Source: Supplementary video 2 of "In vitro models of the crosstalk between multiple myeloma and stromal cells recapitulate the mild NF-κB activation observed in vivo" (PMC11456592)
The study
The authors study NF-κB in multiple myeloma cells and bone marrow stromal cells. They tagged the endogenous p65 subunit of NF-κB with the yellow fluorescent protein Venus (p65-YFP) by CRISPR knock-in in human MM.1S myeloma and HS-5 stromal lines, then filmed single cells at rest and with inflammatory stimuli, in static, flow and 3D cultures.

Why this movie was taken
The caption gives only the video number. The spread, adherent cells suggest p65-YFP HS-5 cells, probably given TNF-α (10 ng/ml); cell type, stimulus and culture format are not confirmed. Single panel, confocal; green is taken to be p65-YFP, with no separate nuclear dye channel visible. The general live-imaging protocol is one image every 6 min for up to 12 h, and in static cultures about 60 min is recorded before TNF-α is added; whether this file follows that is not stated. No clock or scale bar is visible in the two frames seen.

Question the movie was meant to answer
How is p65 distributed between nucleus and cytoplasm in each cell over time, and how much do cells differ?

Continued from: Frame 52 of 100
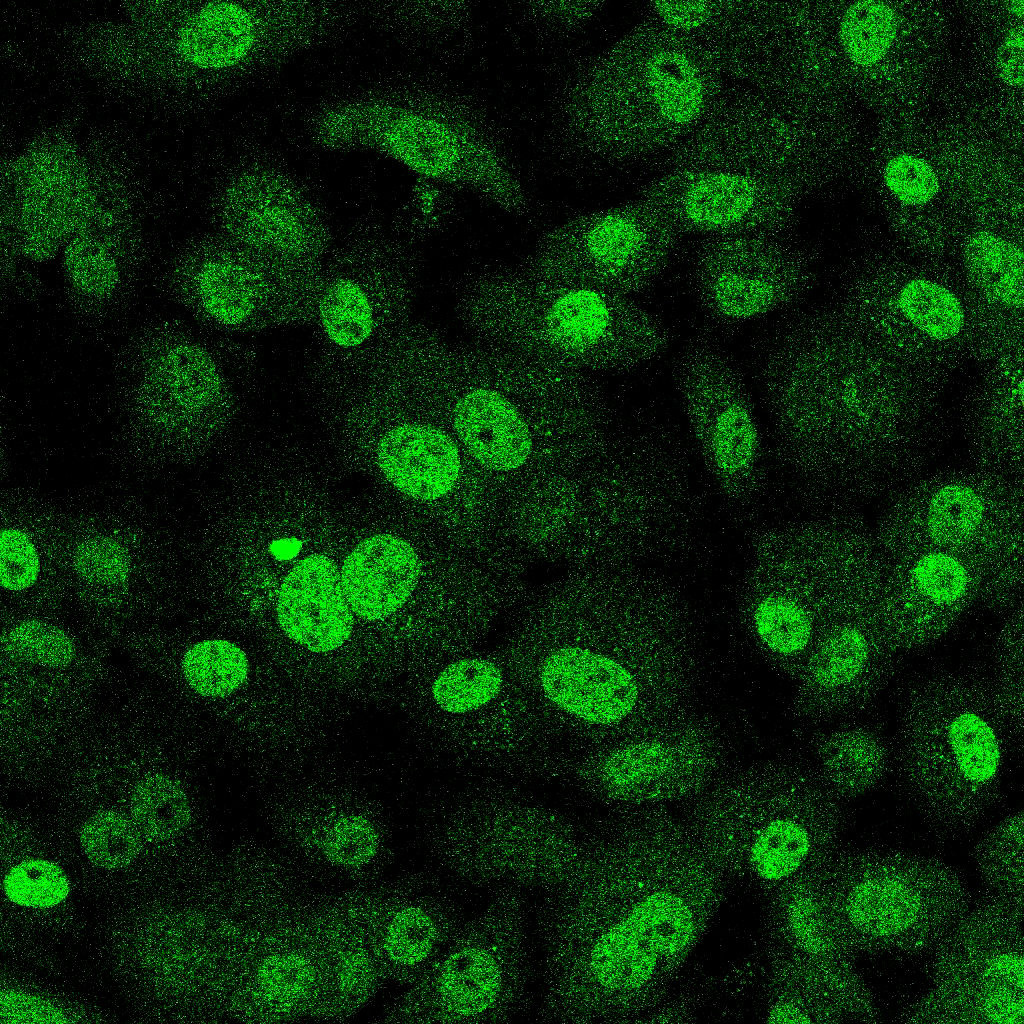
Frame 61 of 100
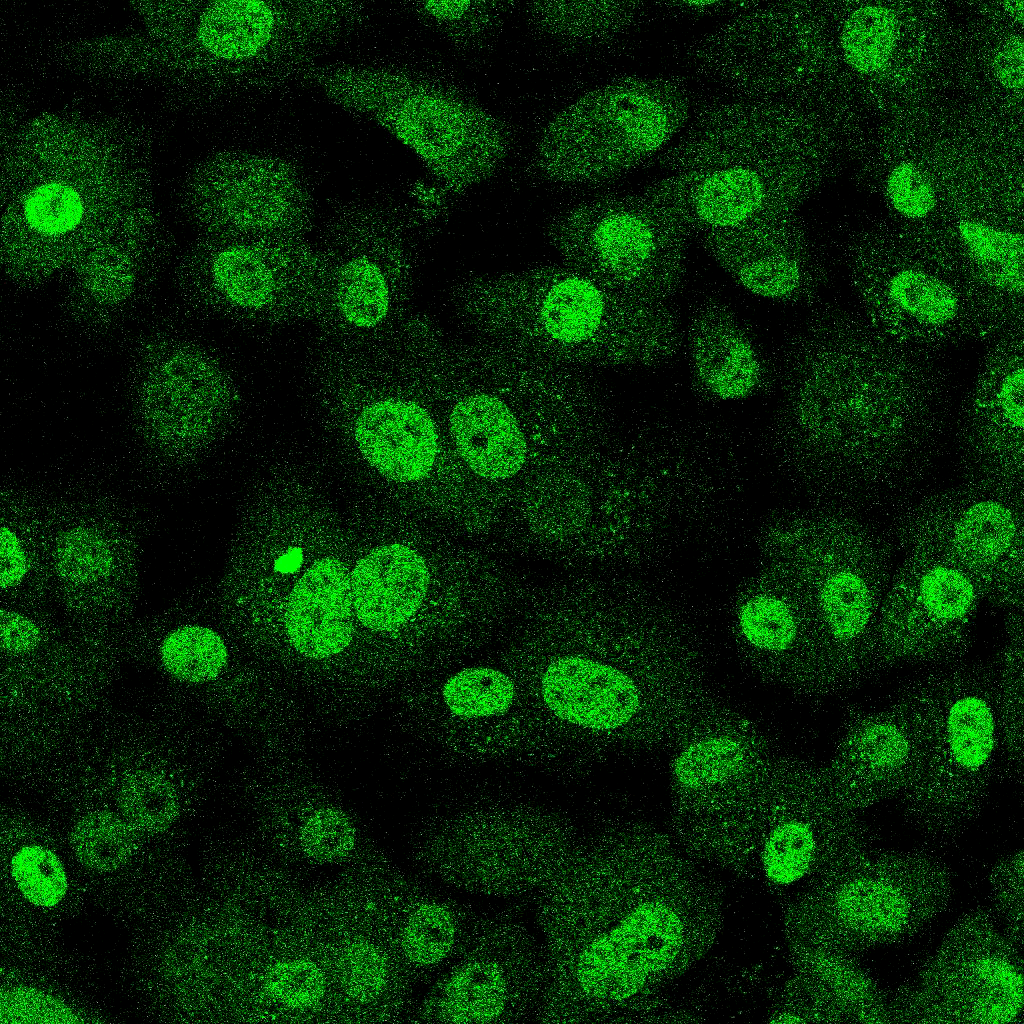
The stromal cells are still on the NF-κB plateau: most nuclei retain p65-YFP well above their cytoplasm, including the large ones, and no shared export has begun. The touching pair has dimmed by about 5–7% since frame 52, too little to call export. The two lower-left nuclei remain modest, although still brighter than their cytoplasm, so low set points also persist.

The faint upper-left cell now reveals a strongly p65-filled nucleus. No dark nuclear void was visible there before, so the nucleus probably moved into the optical slice rather than importing p65 anew. At the right, a nucleus narrowed to a crescent and then became a filled oval, so its temporary loss of signal was probably tilt or deformation, not an export cycle.

A dim nucleus toward the lower right now stands out more clearly; renewed import is possible, but so is better focus. The spindle cell has shortened, and a cell near the top has drawn into a compact oval with brighter cytoplasm around its nucleus. That lower contrast could reflect partial export, but thickening of the cell is at least as likely.

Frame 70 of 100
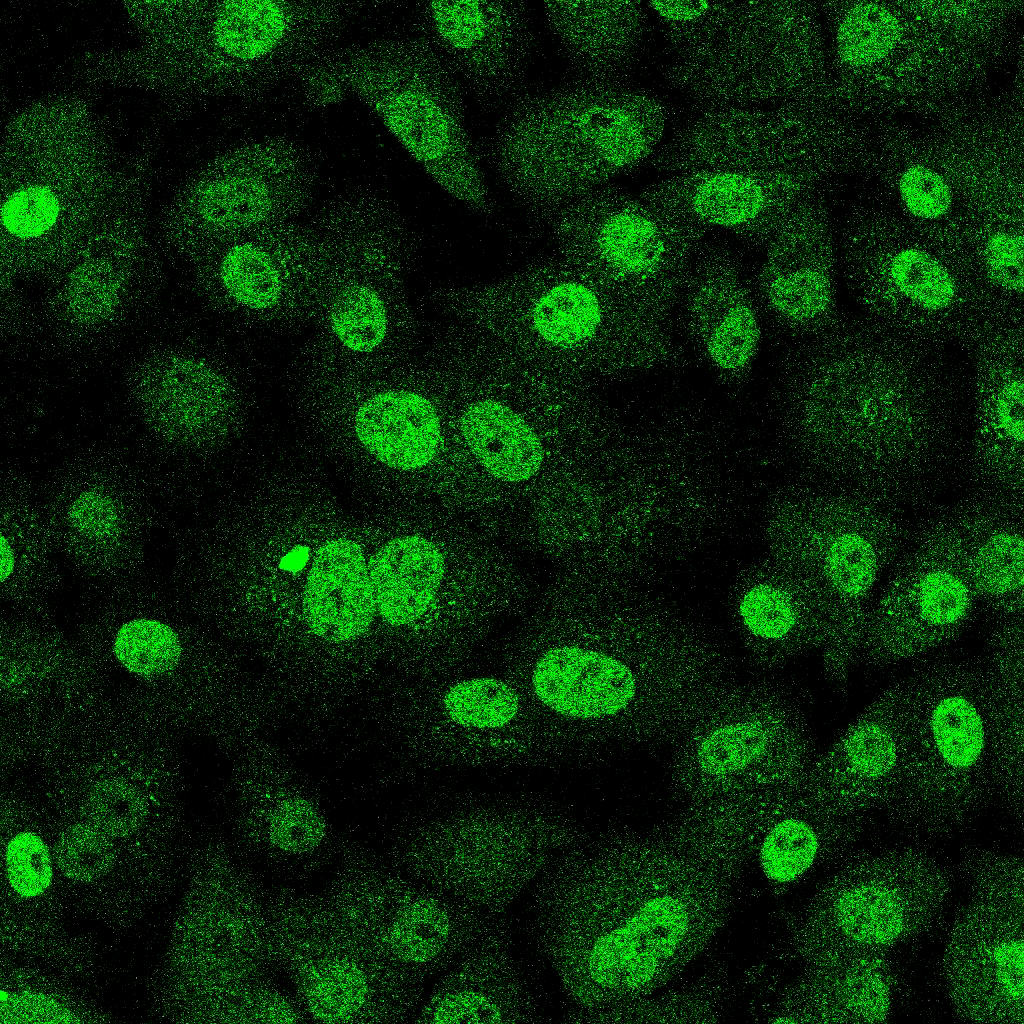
The stromal cells are still sustaining nuclear NF-κB, and no shared export phase appears: p65-YFP still exceeds the cytoplasm in most nuclei, including all the large ones. IKK activity probably continues to offset new IκBα. Weak responders are still present: the two lower-left nuclei stay modest, the upper one now only about one and a half times as bright as its cytoplasm, and the faint nucleus right of the large ones has almost merged with its surroundings. The broad right-hand cell still has no visible nuclear boundary.

In the upper left, a cell that looked like a diffuse disc has elongated and now reveals a modestly p65-enriched nucleus. Because its shape changed at the same time, the nucleus more likely entered the optical slice than imported p65 anew. Near the top, another cell has drawn into a spindle while retaining nuclear p65, so migration and reshaping continue without ending the response. Repeated images (61 and 63, 65 and 67) leave too few time points to exclude brief p65 cycles.

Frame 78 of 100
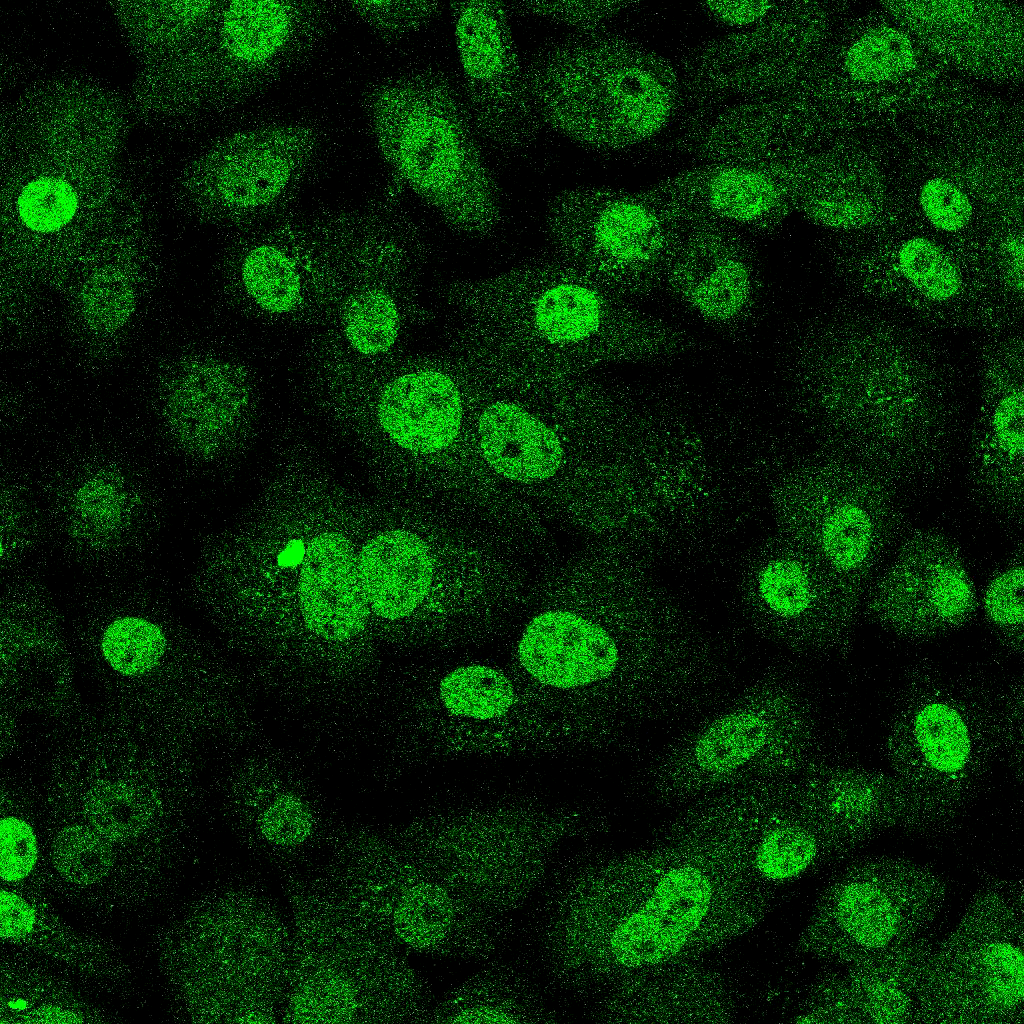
The stromal cells are still sustaining nuclear NF-κB, with no shared export phase, but the touching pair of large nuclei is losing p65-YFP. One has dimmed by about 17% and the other by about 11% since frame 48, while the other large nuclei stayed nearly constant, so bleaching is an unlikely cause. Partial export, with IκBα beginning to gain on import in this one cell, is possible; a slow change of focus or thickness is not excluded, since the cytoplasm rose only a little. Of the two modest lower-left nuclei, the upper stays only about one and a half times as bright as its cytoplasm.

The clearest abrupt loss is in a dim lower-right nucleus, which shrank to a diffuse patch. Its outline blurred and its cytoplasm did not visibly gain p65-YFP, so it probably left the optical slice; if this is the nucleus that sharpened by frame 61, renewed import then looks less likely.

Reshaping also alters contrast. The spindle near the top has broadened and its neighbour has rounded up, both with brighter cytoplasm around nuclei that still hold p65. Thickening could explain this, though partial export remains possible. In the upper-right group, one nucleus became a thin crescent, more consistent with tilt or deformation than export.

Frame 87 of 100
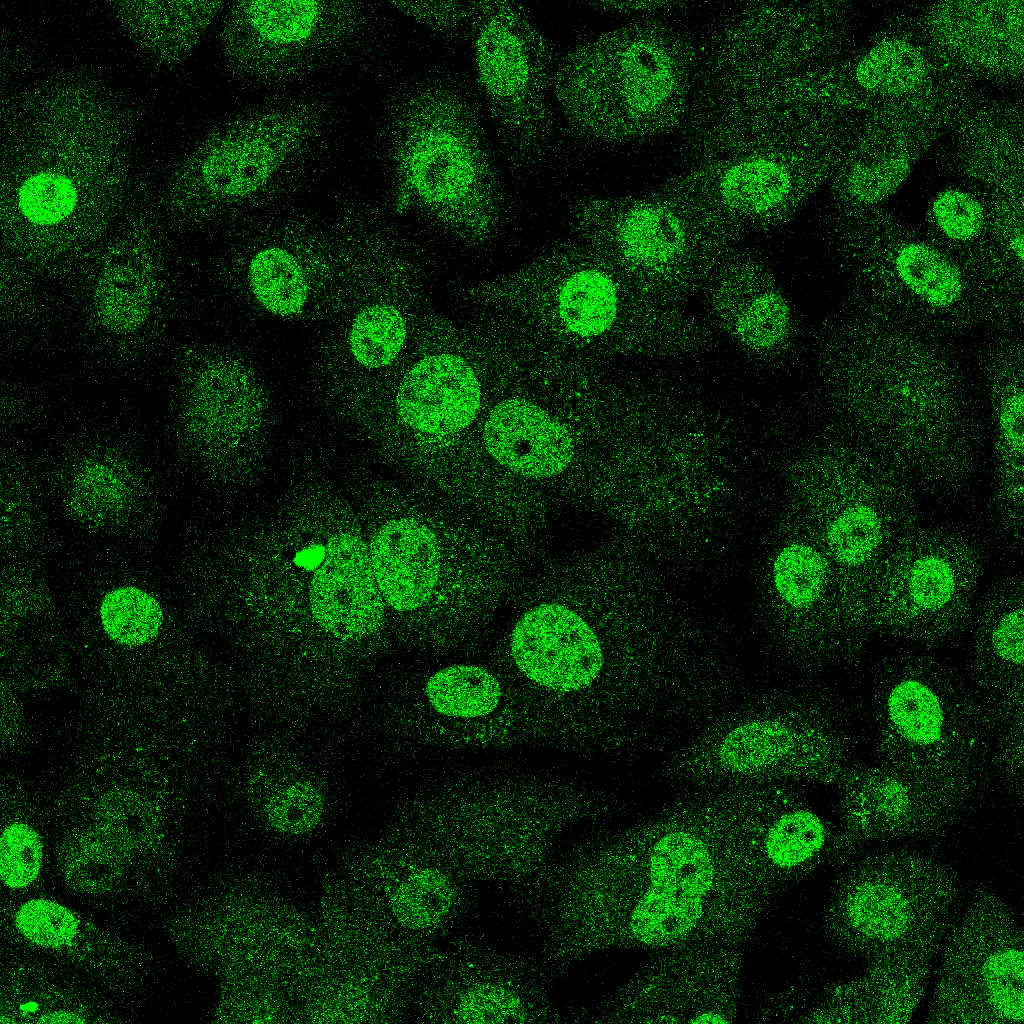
The stromal cells are still sustaining nuclear NF-κB: p65-YFP stays concentrated in most nuclei, and no shared export phase has begun, so import, probably maintained by IKK, is still matching IκBα-driven return. The touching pair is the exception to this steadiness. The member beside an intensely bright compact body has lost a further 8% since frame 78 and is now slightly dimmer than its partner, though both still far exceed their cytoplasm.

The crescent nucleus in the upper-right group has become a modestly filled oval, and a hazy nucleus at the edge of a right-hand cell is now well defined. Both fit nuclei turning or moving into the optical slice better than new p65 import. The rounded cell near the top also shows its nucleus more clearly, weakening the case for export there.

The two lower-left nuclei remain visible but weak, roughly two to three times as bright as their cytoplasm; the lower one has faded without a visible cytoplasmic gain, so export and focus loss are both possible. The broad right-hand cell and the faded one right of the large nuclei show no nuclear boundary, so their nuclei may lie outside the slice.

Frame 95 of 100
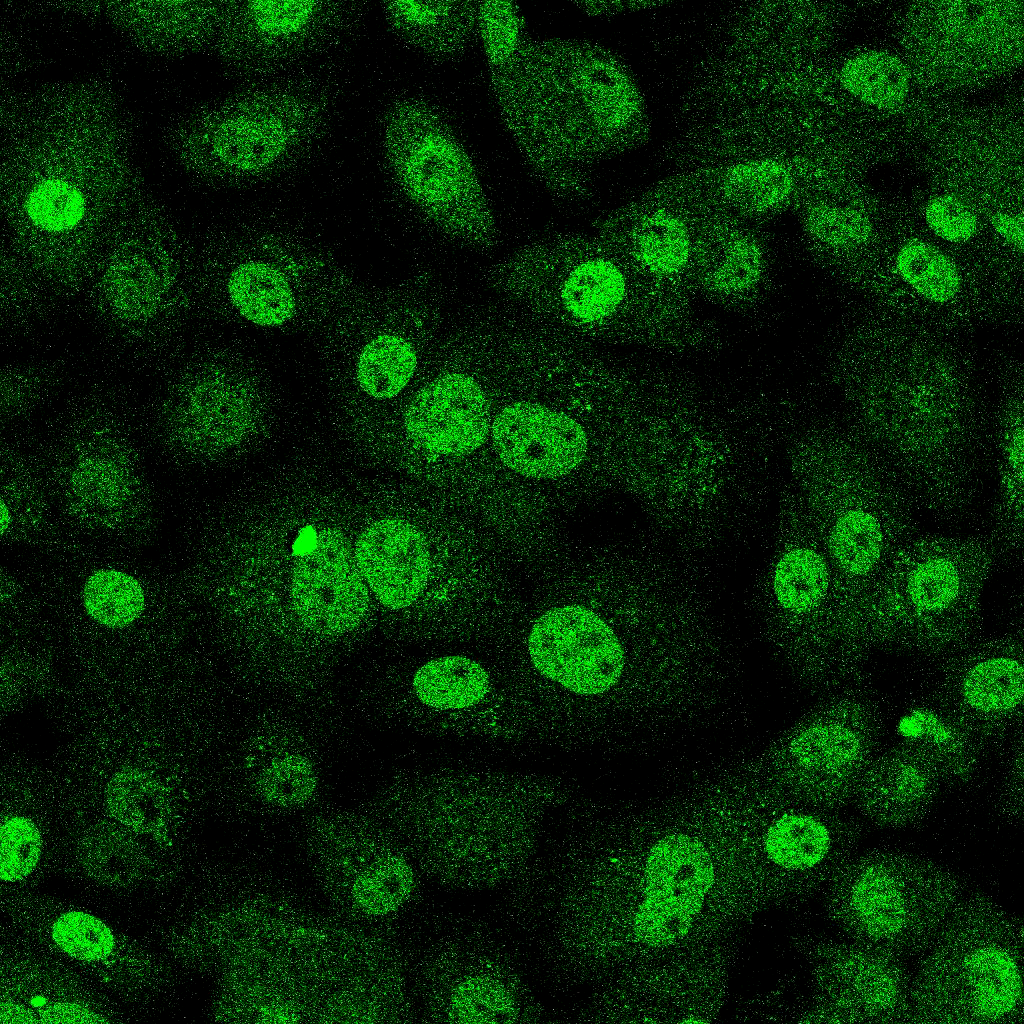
The stromal population is still holding p65 in its nuclei, with no shared export phase, but one strongly responding cell at the right may have begun to die. Its large p65-filled nucleus collapsed between two successive images, frames 87–90 and 91, to about 40% of its former area, a blurred body without visible nucleoli, and by frame 95 this had become a compact clump with a curved, ragged extension. Nuclear condensation and fragmentation, as in apoptosis, would explain this better than export, which should fill the cytoplasm without shrinking the nucleus. The body did not brighten overall as it shrank, so p65 also left the slice or the cell; without a DNA or caspase marker, folding or detachment remains possible. TNF-α can trigger caspases, although NF-κB usually induces survival genes; here nuclear p65 evidently did not guarantee an intact nucleus.

The large nuclei remain filled, although the touching pair's nucleus beside the bright body has kept dimming. The upper lower-left nucleus again stands slightly clear of its cytoplasm, favouring focus over lasting export. Near the top, one cell has tapered and its neighbour has stretched, the latter with little nuclear-cytoplasmic contrast; thickening or partial export could explain that.

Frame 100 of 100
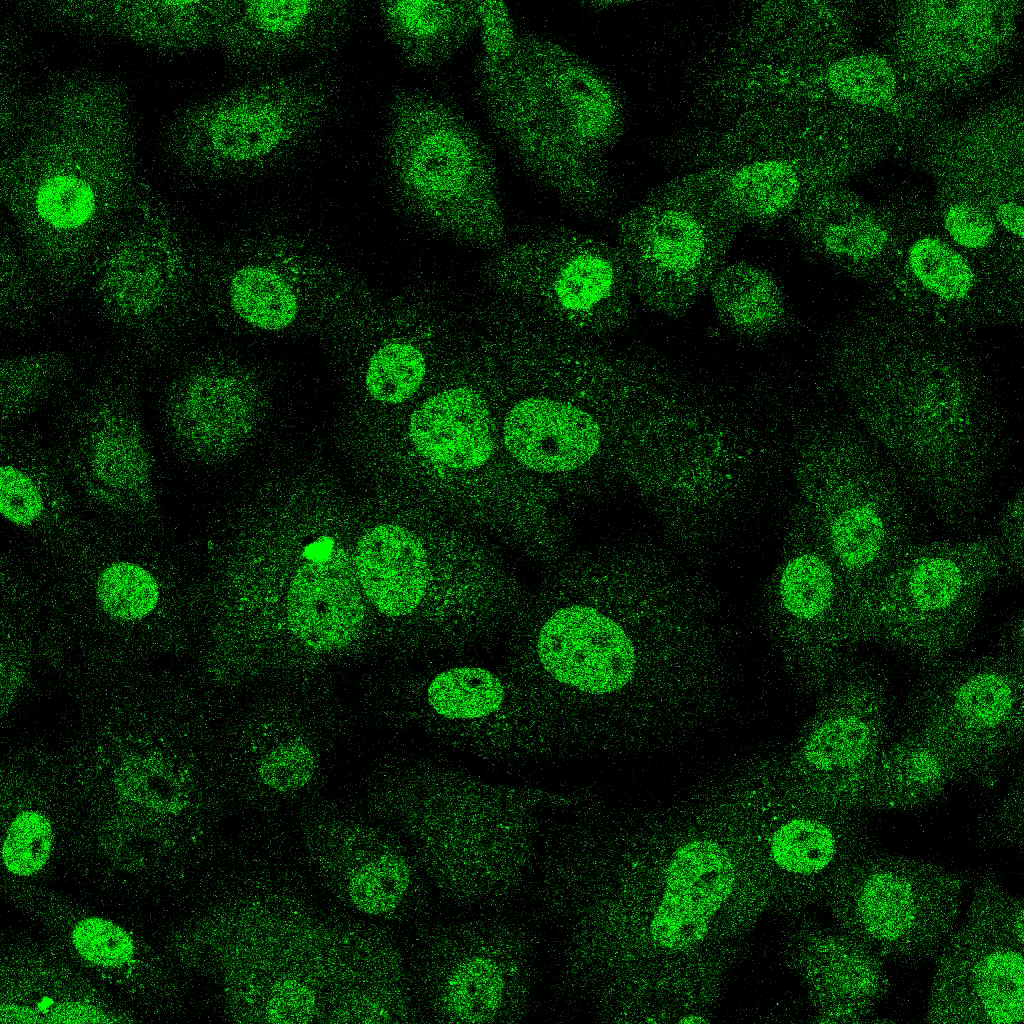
The stromal cells end the movie with NF-κB still switched on: p65-YFP stays concentrated in most nuclei, and no shared export phase ever appeared. The typical nucleus is still about 3.4 times as bright as its cytoplasm. Sustained IKK activity, which keeps new IκBα from winning, remains the likeliest but untested explanation. In the touching pair the nucleus beside the bright body has fallen about 31% since frame 48, against 13% in its partner, a slow local loss that may be partial export or a change of focus.

The condensed p65-bright clump at the right has vanished, leaving only the dim neighbouring nucleus nearby. A dying cell detaching or breaking up would explain this and slightly strengthens the death reading, but the clump may simply have left the optical slice. Frames 95–99 are one image, so its loss was not caught in progress.

In the upper-right group, one cell has drawn into a compact body and a gap has opened between it and its neighbours. Its weak nuclear contrast could reflect thickening as much as export.

Overall, p65 entry was widespread but unequal, with several weak responders persisting; abrupt apparent cycles in single nuclei were mostly explicable by movement or focus.

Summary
These adherent cells, probably HS-5 stromal cells, run NF-κB as a shuttle. In other work, IκBα holds p65 in the cytoplasm until IKK triggers its destruction. Freed p65 then enters the nucleus and induces new IκBα, which exports it again.

At frame 1, p65-YFP filled the cytoplasm and nearly every nucleus was dark, a state still present through frame 9. At frame 10, the next recorded image, p65 filled most nuclei and had thinned in the cytoplasm; the typical nuclear-to-cytoplasmic brightness ratio rose from about 0.2 to nearly 4. The field shifted meanwhile, so matching individual cells across the jump is tentative. A nuclear plateau then lasted to frame 100, with no shared export; the ratio eased only to about 3.4 as cytoplasm brightened. Ongoing IKK activity offsetting new IκBα probably explains this. Cell bodies, which covered about 40% of the field at frame 10 against 65% before, filled nearly 60% again by frame 35, through respreading or a change of focus. One nucleus collapsed between two images (frames 87–90 and 91).

The 100 frames contain only 24 different images, each repeated four or five times. If those images were 6 min apart, the whole movie spans about 2.3 h and the plateau about 2 h; with a possible pause and no clock, neither is certain.

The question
The movie answers partly. It shows clearly that p65 moved from cytoplasm (two images, frames 1–9) to nucleus (frame 10) in most cells and stayed there (frames 22, 52, 78, 100). Cells differed mainly in strength: at most times the middle half of measured nuclei lay between about 3 and 5 times their cytoplasm, and the strongest tenth above about 5.5. Initial p65 abundance also varied. Two lower-left nuclei stayed weak and faded slowly.

The movie does not establish import timing or complete ratios for each cell. Entry falls within one interval that includes a field shift, and one optical slice without a nuclear dye confuses export with focus or thickness. The weakest apparent responders may have nuclei outside the slice. In knock-in mouse fibroblasts given TNF-α, about 80% of cells oscillate, with periods of roughly 1.5 to 2.2 h (PMC3942427, PMC2747007). At 6 min per image the plateau would cover only about one such period, so the absence of a shared trough is informative but does not exclude slower, brief or single-cell cycles.

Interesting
1. One strongly responding cell lost its nuclear shape: its p65-filled nucleus shrank to about 40% of its area (frame 91), became a ragged clump (95) and was gone by 100. Apoptosis despite nuclear p65 is plausible, but the p65 did not become more concentrated overall, so folding or detachment remains possible; confidence is low to moderate. Caspase-3/7 and DNA dyes, with and without caspase inhibition, would test it.

2. The touching large nuclei seem to share one cytoplasm, suggesting a binucleate, perhaps polyploid cell. From frame 48 to 100, the one nearer the bright body lost about 31% of its p65-YFP and its partner about 13%, while other large nuclei changed little, so bleaching is unlikely. Slow partial export, unequal within one cell, is possible, but focus or thickness is a strong alternative; confidence in the dimming is high, in its cause low. Membrane and DNA labels with z-stacks would settle this.

3. An intensely bright compact body is present near this pair from frame 10 to 100. It starts well clear of the nearer nucleus, closes in by frame 48 and later lies against it, with a small dark hollow beside it from frame 87. It could be engulfed debris in a vacuole, an autofluorescent lysosome or a p65 aggregate. I am confident that it persists and approaches, but not of its identity or whether it lies inside the cell. Untagged controls, spectral imaging, LysoTracker and p65 immunostaining could distinguish these.

